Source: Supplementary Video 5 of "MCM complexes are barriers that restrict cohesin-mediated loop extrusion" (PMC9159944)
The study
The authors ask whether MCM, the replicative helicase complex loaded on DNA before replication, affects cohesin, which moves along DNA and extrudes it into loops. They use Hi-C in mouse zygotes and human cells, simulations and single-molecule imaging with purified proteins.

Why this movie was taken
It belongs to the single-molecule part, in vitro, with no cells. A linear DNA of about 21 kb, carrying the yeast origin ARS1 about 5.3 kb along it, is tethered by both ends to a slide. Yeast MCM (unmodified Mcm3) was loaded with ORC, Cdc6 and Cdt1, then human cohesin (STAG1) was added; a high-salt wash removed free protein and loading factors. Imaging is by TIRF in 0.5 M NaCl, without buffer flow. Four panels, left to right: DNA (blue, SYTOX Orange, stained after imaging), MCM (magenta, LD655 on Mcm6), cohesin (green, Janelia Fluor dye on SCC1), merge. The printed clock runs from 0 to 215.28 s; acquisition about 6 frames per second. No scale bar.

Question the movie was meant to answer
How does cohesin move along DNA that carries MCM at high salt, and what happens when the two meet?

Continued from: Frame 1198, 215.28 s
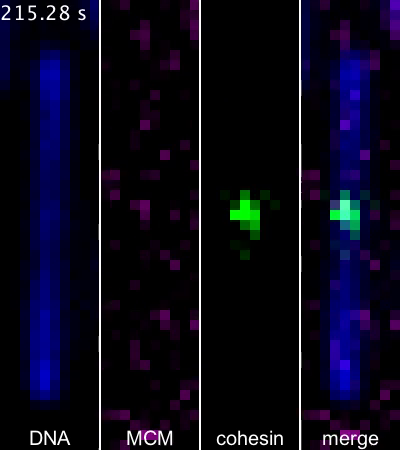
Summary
MCM loaded onto DNA in G1 is probably a double hexamer encircling the duplex, while cohesin can entrap DNA and slide along it. After the 0.5 M salt wash, one cohesin focus remained on the tethered DNA for 215 s, as expected of a topologically held ring. It slid several kilobases between frames and reversed in open DNA, including near 131.76 s. Steps gave roughly 15 to 20 kb²/s, consistent with thermal diffusion and much faster than loop extrusion. Cohesin reached the far tether region (for example 88.56, 131.76 and 167.76 s) without leaving the DNA. It came up to MCM about fifty separate times (for example 0.72, 14.04, 57.24, 106.56, 138.96, 170.64 and 212.04 s) and was next seen on the long arm each time. Visits lasted about a second or less. MCM kept its site, so cohesin neither pushed nor dragged it detectably. MCM's signal stayed steady to about 165 s, wavered, fell to some 40% near 171 s, and vanished between 212 and 214 s. These two lasting losses are probably two labelled Mcm6 subunits bleaching in turn; cohesin went on being turned back after the first.

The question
The movie gives a clear answer for this molecule and a partial one in general. Cohesin diffuses freely along the long arm, but MCM confines it to that side: it approaches, overlaps and leaves without lasting capture or a visible bypass. The frames at 0.72–1.44, 57.24–61.92, 137.52–139.68, 170.64–171.36 and 191.52–192.96 s show this best; 84.24, 132.48 and 166.32 s show typical long-arm positions. Tracked about three times a second, cohesin was never on the short arm. In the study's companion recording at the same salt without MCM, cohesin covered the whole DNA and was never away from an end segment of similar size for more than about 11 s. In another companion molecule at 0.5 M, cohesin passed MCM several times, so the block is strong but not absolute. Diffraction hides contact, and a crossing and return within 0.36 s cannot be excluded. ATP-driven extrusion is not tested.

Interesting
First, MCM appears about 7 kb from the nearer tether, whereas ARS1 is 5.3 kb from one end. Uneven stretching is not obviously the cause, since the share of DNA stain on the short arm also corresponds to about 7 kb; registration with the DNA image, taken afterwards, could contribute, or MCM could have slid or loaded elsewhere. Confidence is low; marking ARS1 independently and mapping many molecules would test it.

Second, MCM stays put and survives cohesin's collisions. Loaded MCM is slowly mobile, in a salt-dependent way, in other work (PMC7998030). Here its focus shifts by only about 0.5 kb over the movie, and cohesin's turning points shift the same way, so stage drift is the likelier cause. Tracking MCM without cohesin, against a fixed DNA mark and across salt concentrations, would help.

Third, cohesin leaves MCM quickly, often within a second, suggesting a bulky obstacle rather than a binding partner. It spent somewhat more time near MCM before about 85 s than even wandering predicts, but not afterwards. Confidence is moderate, because high salt could mask weak contacts. Dwell times at physiological salt, with Mcm3 mutated at candidate cohesin-binding motifs and a similar-sized inert roadblock for comparison, would separate binding from bulk.

